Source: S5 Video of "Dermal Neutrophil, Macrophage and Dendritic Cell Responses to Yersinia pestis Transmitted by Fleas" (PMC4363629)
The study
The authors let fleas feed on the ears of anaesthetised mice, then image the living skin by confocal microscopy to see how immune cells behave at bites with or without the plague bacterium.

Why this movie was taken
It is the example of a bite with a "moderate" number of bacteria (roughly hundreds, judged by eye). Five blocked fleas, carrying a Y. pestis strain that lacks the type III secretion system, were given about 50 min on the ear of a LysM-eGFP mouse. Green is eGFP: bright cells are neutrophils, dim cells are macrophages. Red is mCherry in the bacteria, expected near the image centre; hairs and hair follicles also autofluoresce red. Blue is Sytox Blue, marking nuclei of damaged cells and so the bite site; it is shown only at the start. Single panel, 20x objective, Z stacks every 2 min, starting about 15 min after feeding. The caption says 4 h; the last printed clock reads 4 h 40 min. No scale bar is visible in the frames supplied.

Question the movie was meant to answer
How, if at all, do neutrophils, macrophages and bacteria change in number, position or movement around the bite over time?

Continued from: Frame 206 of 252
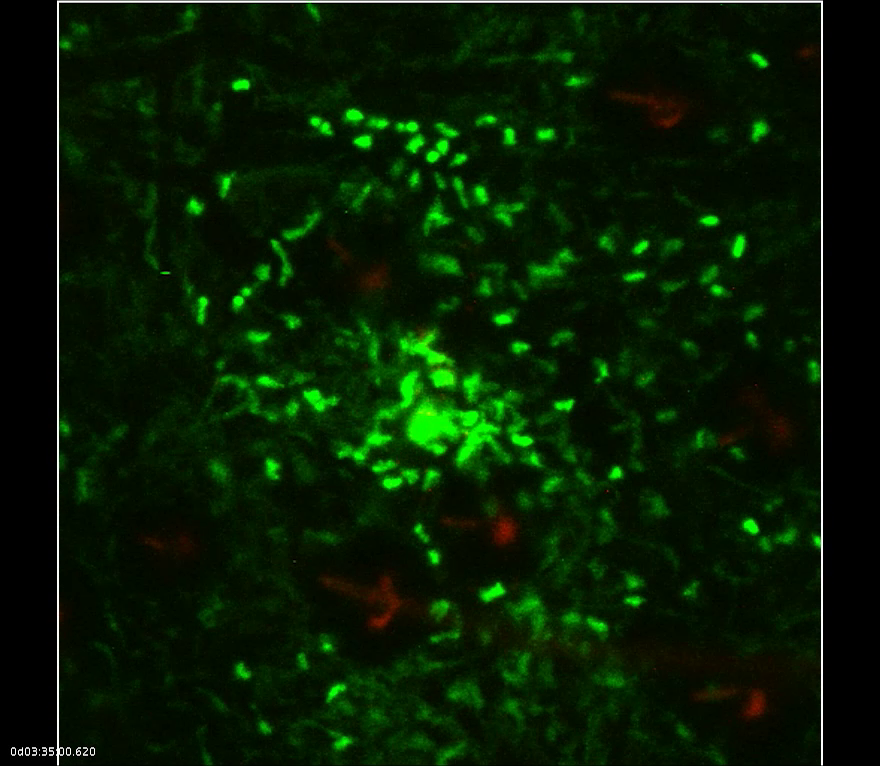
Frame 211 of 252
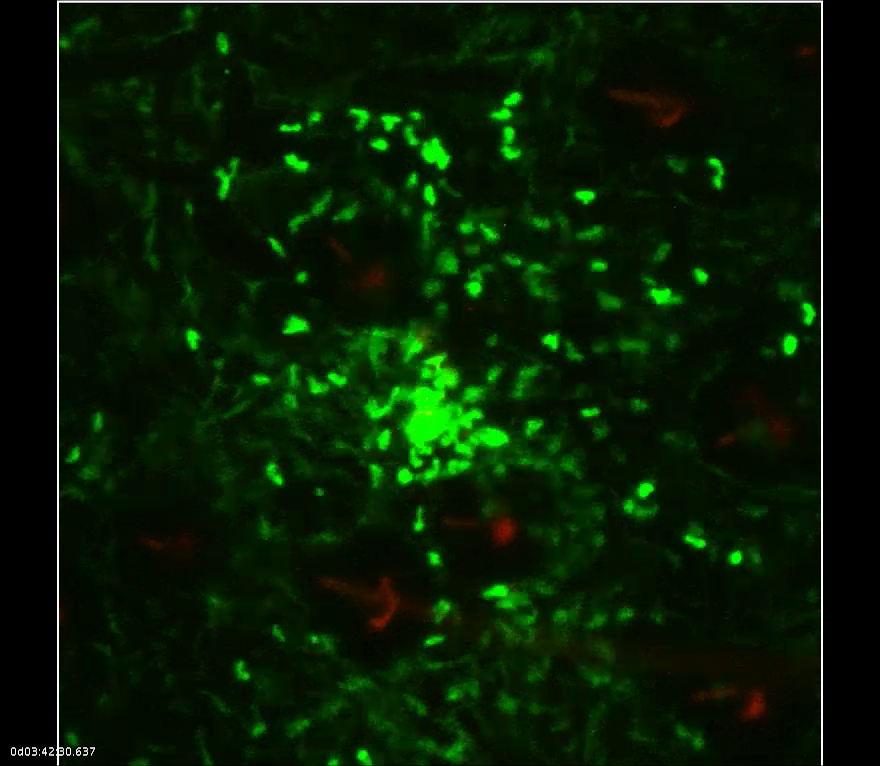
The swarm has reached a dynamic balance, with a stable centre and an edge that keeps exchanging neutrophils. Beside the core, the loosened side lobe re-forms as a tight clump by 3 h 37 min, then opens into separate cells by 3 h 40 min. By 3 h 42 min the surrounding cells are sparser and many look rounder, while the dense part extends up along the bacterial track. The edge rearranges without losing ground: bright eGFP around the bite ends slightly above its 3 h 35 min level, about a quarter higher than at 3 h 27 min, so the recent widening has been kept. Retention is probably strongest at the track itself, where bacterial and damage products would be concentrated.

The brightest mCherry deposit stays fixed within the core as neighbouring cells rearrange, so some bacteria appear held there, inside neutrophils or wedged between them. Faint mCherry also persists at the track's upper end.

Beyond the upper follicle, the row briefly links into chains, then spreads out. By 3 h 42 min a short file runs from it toward the bite, a possible inward route. Macrophages show no clear convergence.

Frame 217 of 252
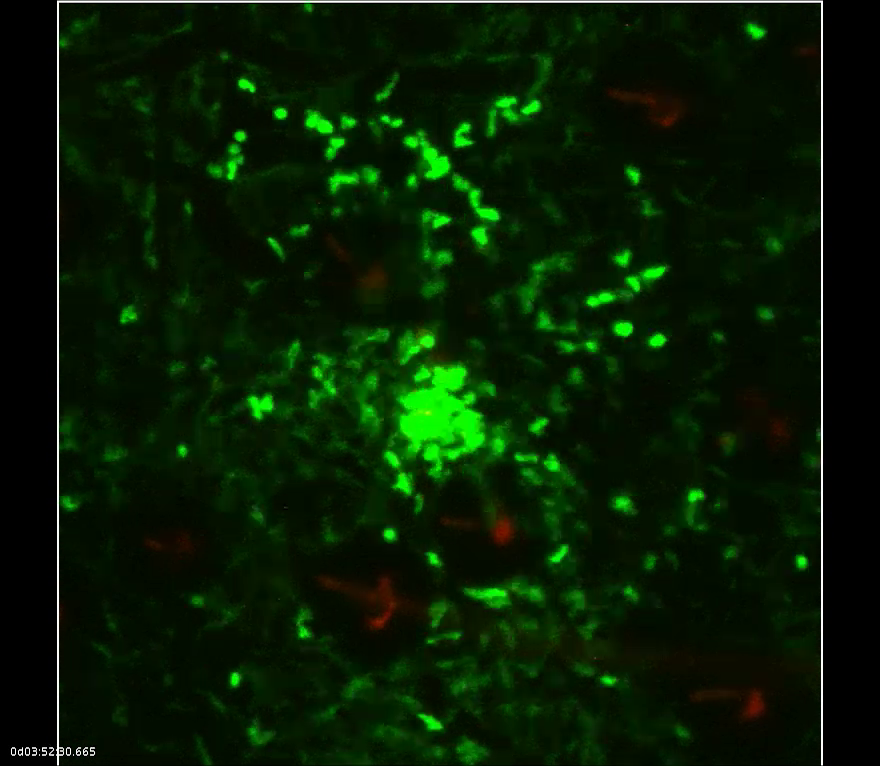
The swarm is packing inward: its core has grown into a broader, rounder neutrophil aggregate with fewer loose cells around it. At 3 h 47 min the core still has trailing lobes. By 3 h 50 min it bulges up along the track, and by 3 h 52 min these parts form one compact mass. Bright eGFP rises at the centre while the total around the bite hardly changes, so nearby cells have probably joined the core and the overall balance still holds. Adhesion between neutrophils and locally released LTB4 could reinforce such packing, but neither is labelled.

The small mCherry overlap remains fixed in the core, so bacteria still appear held there. Just above, faint mCherry lies in a gap between the core and a few neutrophils at the track's upper end, so coverage of the bacteria is uneven.

Beyond the upper follicle, neutrophils link into a chain that angles away to the side of the bite rather than straight in. That weakens my inward-route reading, although a few cells still lie along the direct line. Macrophages show no clear convergence.

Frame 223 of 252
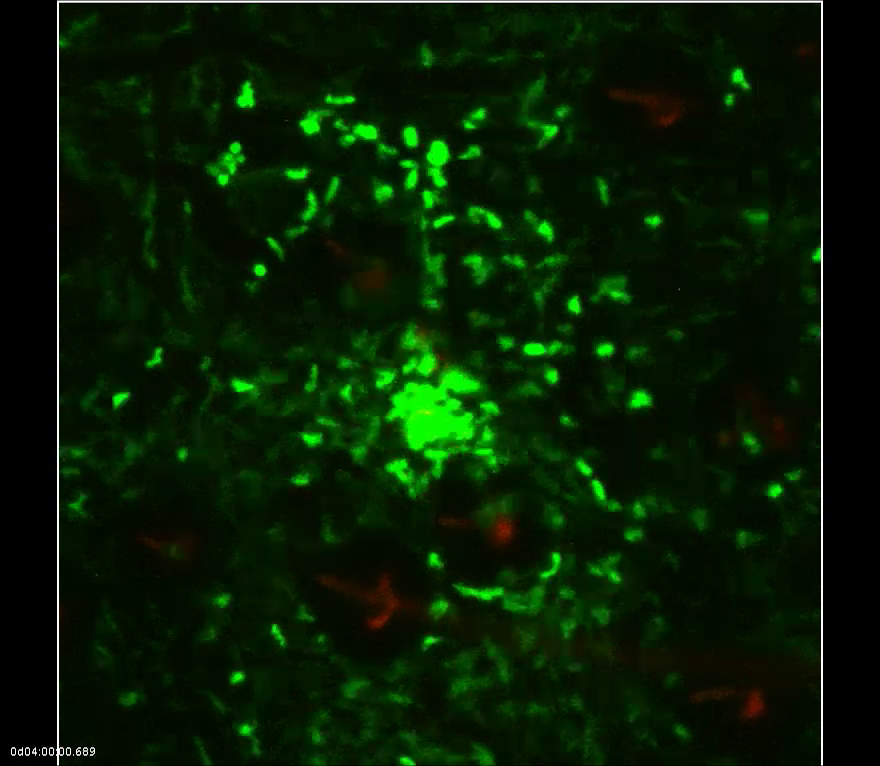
The swarm is still holding its centre but has loosened at the rim, so the packing I described was another swing in neutrophil exchange. The core stays compact at 3 h 55 min. By 3 h 57 min separate cells stand out along its upper edge, and by 4 h it is broader and more ragged, with many dimmer cells around it. Some of those may be deeper neutrophils or macrophages. The small mCherry overlap stays fixed in the core, and faint mCherry persists at the track's upper end among hazy eGFP, so bacteria remain there without resolved uptake.

Beyond the upper follicle, the angled chain breaks into single cells by 3 h 55 min, showing that its contacts were brief. The clump at its head lasts until about 3 h 57 min, then opens. A thin, dim eGFP strand runs from it toward the bite, and by 4 h a few neutrophils lie along its upper part. This partly revives the inward-route idea, perhaps along a vessel or fibre. Elsewhere, elongated cells curve around the lower follicle, probably following its sheath or capillaries.

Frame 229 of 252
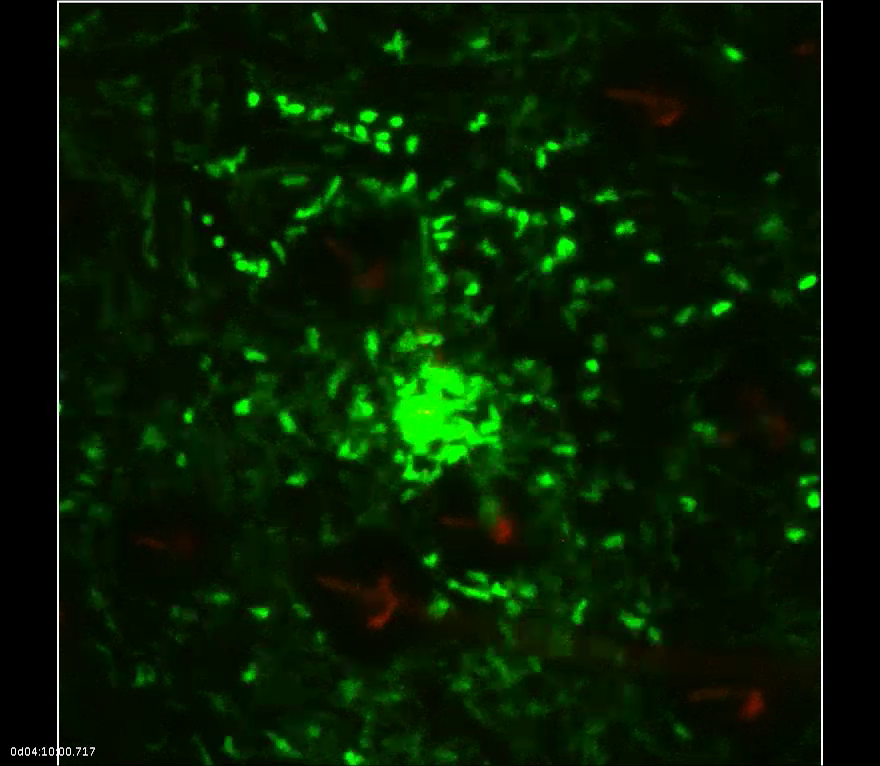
The swarm is still holding neutrophils at its centre while its rim rearranges and gains cells. At 4 h 02 min a lobe sits on the core's upper side. By 4 h 05 min separate cells ring the core, and by 4 h 10 min the mass is broader and fuller away from the upper follicle, but open gaps show that it is not tightly packed. Bright eGFP around the bite grows by nearly a fifth from 4 h to 4 h 10 min, the largest gain since the core formed and widened. The last step spans about 5 min, so cells cannot be followed into it. The small mCherry overlap stays fixed in the core and faint mCherry persists at the track's upper end, now beside brighter cells, so bacteria remain held locally with uptake unresolved.

Beyond the upper follicle, the head clump is gone by 4 h 02 min, and neutrophils re-form a loose row by 4 h 10 min. The dim strand leading to the bite stays put while neutrophils change around it. No such strand lay there before about 3 h 40 min, so it is probably eGFP cells stretched along a fixed route, such as a vessel wall, a fibre or the follicle's edge, rather than a resident macrophage lining. Steady inward traffic along it is not shown. Macrophages show no clear convergence.

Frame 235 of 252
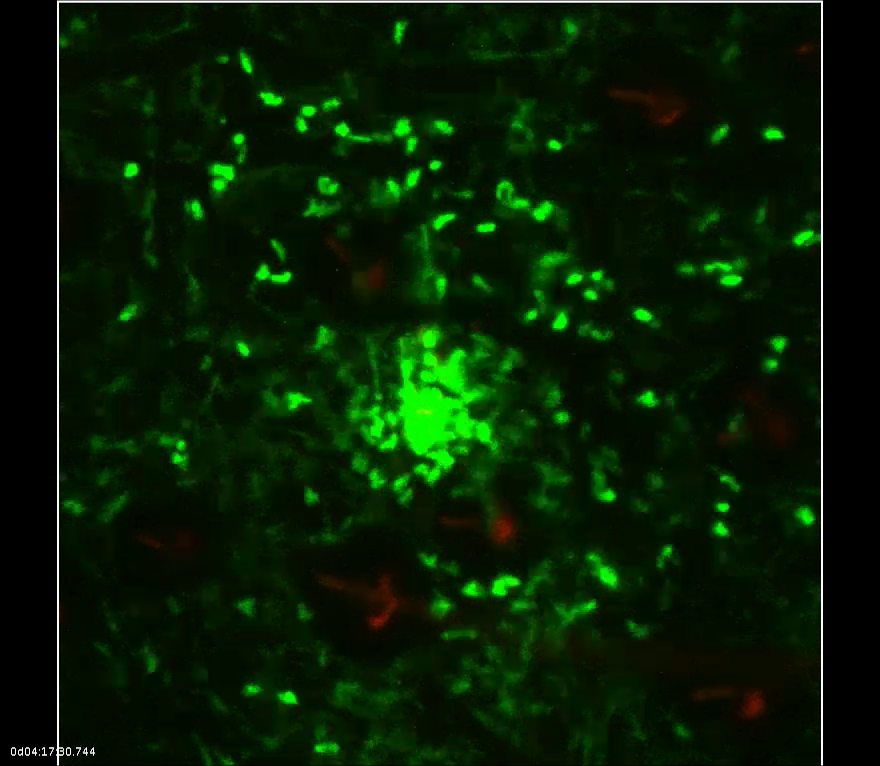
The swarm is spreading back up the bacterial track, so neutrophils now cover nearly all of the mCherry left there. At 4 h 12 min the core tightens, with only hazy cells at the track's upper end. By 4 h 15 min bright neutrophils bridge that gap, and by 4 h 17 min core and upper end form one elongated cluster ringed by small, separate cells. The tissue just beyond holds fewer bright cells, so some have probably joined, although cells cannot be followed individually. The swarm taking on the wound's shape fits signals held along the track. The small mCherry overlap stays fixed in the core; the upper mCherry is now largely masked, which need not mean killing.

Thin, straight eGFP strands appear along the cluster's side, roughly parallel to the fixed strand near the follicle. One lies exactly where an elongated strand stood from 3 h 32 min to 3 h 42 min, which favours cells stretching along a lasting guide, such as a fibre or small vessel, over chance shapes.

Beyond the upper follicle, the row lasts until 4 h 15 min, then loosens without streaming inward. Macrophages show no clear convergence.

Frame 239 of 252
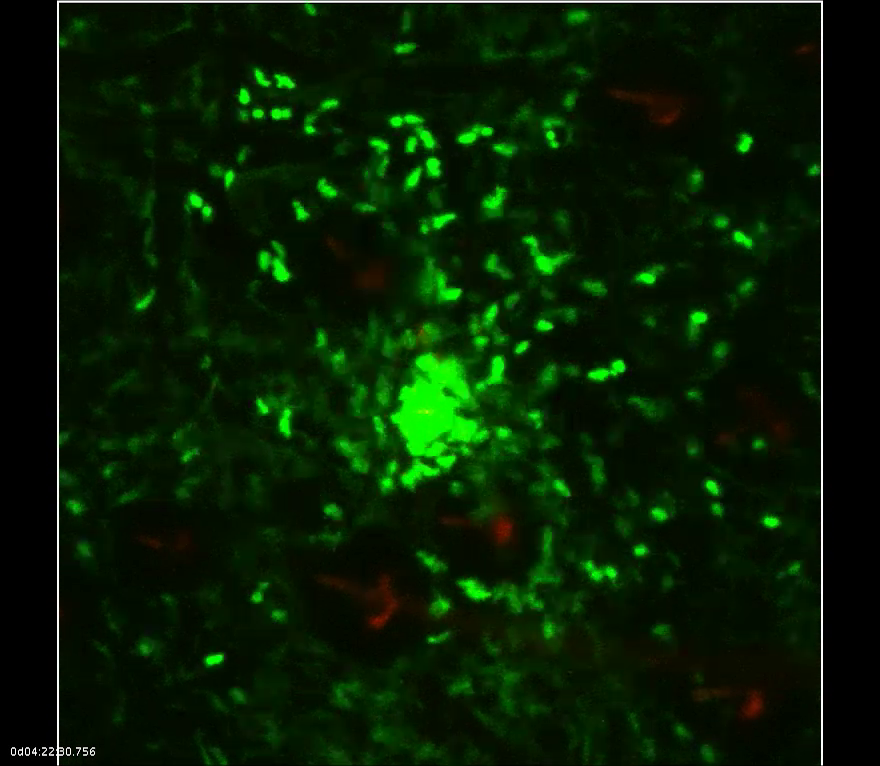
The swarm has pulled back to its core, so the spread along the wound was another brief extension. By 4 h 20 min the gaps between its neutrophils have largely closed into one dense mass, and the ring of separate cells around it has thinned. It stays compact at 4 h 22 min, with mostly dim cells around it. Neutrophils have largely left the track's upper end, and faint mCherry shows there again. The bacterial signal was therefore covered, not lost, and the small overlap in the core has not moved.

New neutrophils may be arriving from the side. The loose group on the bite's flank, away from the upper follicle, disperses, and by 4 h 22 min elongated cells lie in a scattered band reaching the core's upper edge. The intervals are too long to prove their direction.

Beyond the upper follicle, the row breaks up and a small cluster gathers farther out. The strands beside the swarm fade within one time-point, so what showed was cells rather than a vessel or fibre itself. Their return to the same place as at 3 h 32–3 h 42 min still suggests an unlabelled guide beneath them. Macrophages show no clear convergence.

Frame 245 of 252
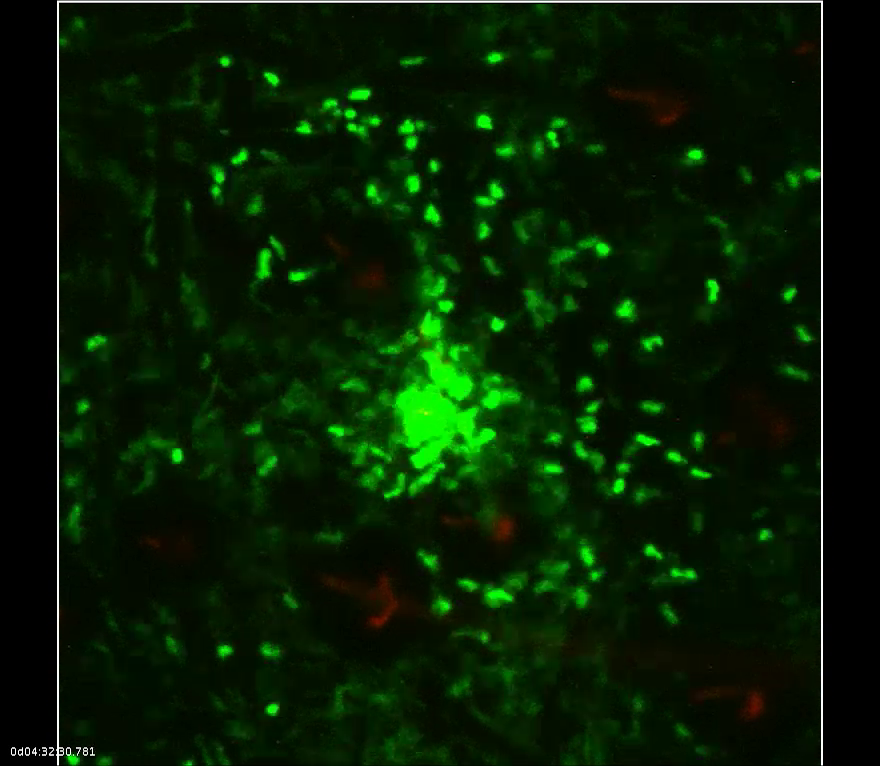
The swarm has reached up the bacterial track again, showing that its neutrophils keep redistributing along the wound around a core that stays put. The core is compact through 4 h 27 min while hazier eGFP cells gather at the track's upper end. By 4 h 32 min bright neutrophils fill that gap and form an arm continuous with the core, whose lower rim loosens into elongated cells. The last step spans 5 min, so the arm could be new arrivals, cells from the core or both.

A broken line of single neutrophils now runs from the upper row, along the fixed strand, to the arm's tip. This again fits an inward route, though direction is unproven. The band I saw on the flank has instead broken into scattered cells, weakening the idea of arrival from that side.

The mCherry overlap remains fixed in the core, and a trace persists at the arm's upper end, mostly covered, so bacteria are still held locally with uptake unresolved. Macrophages show no clear convergence.

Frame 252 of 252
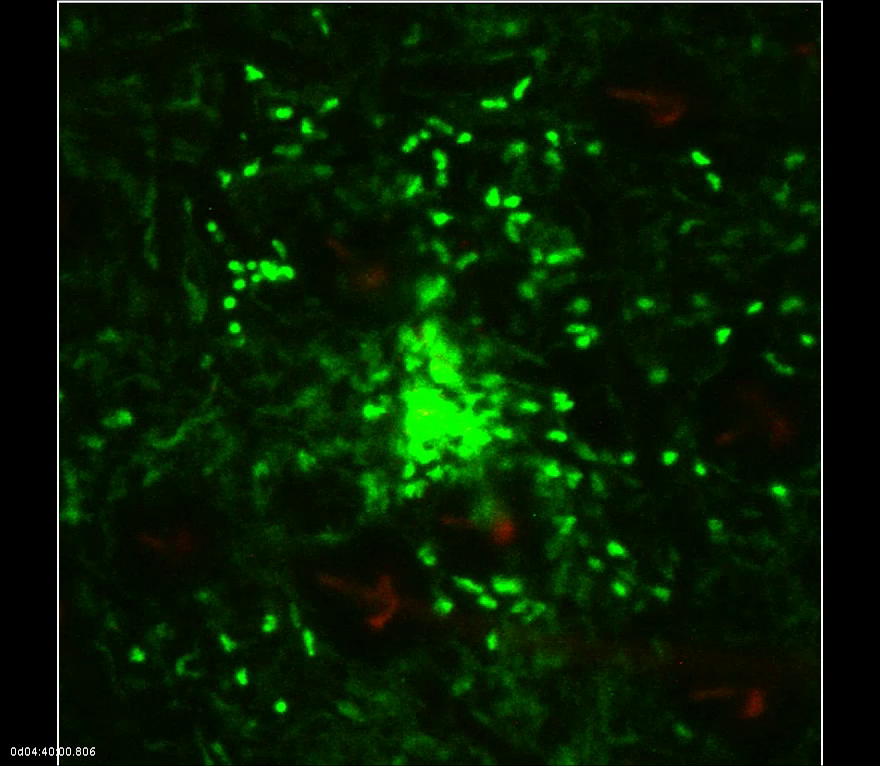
The swarm ends the film still centred on the bacteria, with neutrophils still exchanging around it. The core and its arm draw into one elongated mass at 4 h 35 min. By 4 h 37 min gaps open at the arm's end, exposing mCherry between neutrophils, and by 4 h 40 min cells mostly cover it again. The overlap in the core stays fixed, so bacteria remain held locally, with uptake and killing unresolved.

Beside the upper follicle, a few neutrophils become a cluster of about ten small, round cells. A similar group appeared near there for a single time-point at 35 min, so this may be a place where a vessel delivers neutrophils. The line along the strand breaks up, so steady inward traffic there remains unproven, while a loose file now leads to the core's flank.

Overall, a moderate dose drew few neutrophils for about an hour, then a trickle, and after about 3 h a swarm that kept enlarging in steps to the end. Bacteria showed no clear dispersal. Macrophages did not gather on the bacteria, though dim eGFP thickened on one flank, and neutrophils now obscure the cells nearest the bite.

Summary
Flea mouthparts tear skin and deposit bacteria in the same narrow track. Neutrophils leave the blood, crawl through dermis and gather where attracting and retaining signals are strongest, while resident macrophages form a largely fixed network. Clock times start about 15 min after feeding. For about an hour only scattered neutrophils were present, some visible for a single time-point, and none gathered on the bacteria. From about 1 h they appeared in groups at several places away from the bite. By 2 h 15 min some sat on the track, and by 2 h 55 min they were accumulating loosely. At 3 h 12–3 h 27 min clumps on the lower track fused into a dense swarm core, built on the brightest bacterial deposit. Until 4 h 40 min the core held its place and the swarm enlarged in steps, its bright area growing by about two thirds, while its rim repeatedly loosened, extended up the track and packed again. LTB4, integrins, and bacterial and damage products could explain this behaviour, but none was labelled.

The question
Partly answered. Neutrophils answer clearly: they rose from about a dozen (frame 1) to well over a hundred by eye, became motile, and shifted from scattered groups (frames 117–177) to a swarm on the bite (frames 191–252). Bacteria stayed along the track throughout, with no clear dispersal or carriage. Their mCherry dimmed, but follicle autofluorescence dimmed as much or more, so fading is not evidence of killing; number and uptake are unresolved. Macrophages did not gather on the bacteria: dim eGFP there thinned only as much as in the rest of the field up to about 2 h 10 min. It did thicken on one flank from about 1 h 45 min, which could be macrophages or deeper neutrophils. This bite alone cannot say whether bacteria, injury or flea saliva caused recruitment. In companion movies, a blocked-flea bite without visible bacteria (S3) also ends in a dense swarm, and an uninfected bite (S1) gathers a smaller cluster, so bacteria are not required for neutrophils to collect.

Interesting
1. The swarm core formed where both damaged nuclei (frame 1) and bacteria (frame 53) were densest; those two peaks lie about one cell width apart, so this bite cannot separate them. In zebrafish wounds, contact with necrotic tissue triggers LTB4 release by clustering neutrophils (PMC7372224), so cell damage may choose the site. The match is fairly sure, the cause is not. Test: compare Sytox and mCherry maps with core position across many bites, including uninfected ones, or make laser wounds away from bacteria.

2. The core stayed put while its rim fluctuated over minutes on top of slow net growth (frames 199–252). Retention and departure may be separately controlled. I am confident of the fluctuation and growth, less so of cell exchange. Test: photoconvert core neutrophils and measure residence time, with and without blocking the LTB4 receptor or integrins.

3. Neutrophils repeatedly clustered beyond the upper follicle, round cells bunched near it at 35 min and again at the end (frames 77, 252), and thin eGFP strands reappeared on the same lines (frames 203–211 and 231–235). These may be venule exits and fixed guides such as vessels or fibres. The recurrence is clear; the vessel reading is a guess. Test: label endothelium, blood plasma and collagen, image faster and track cells in three dimensions.

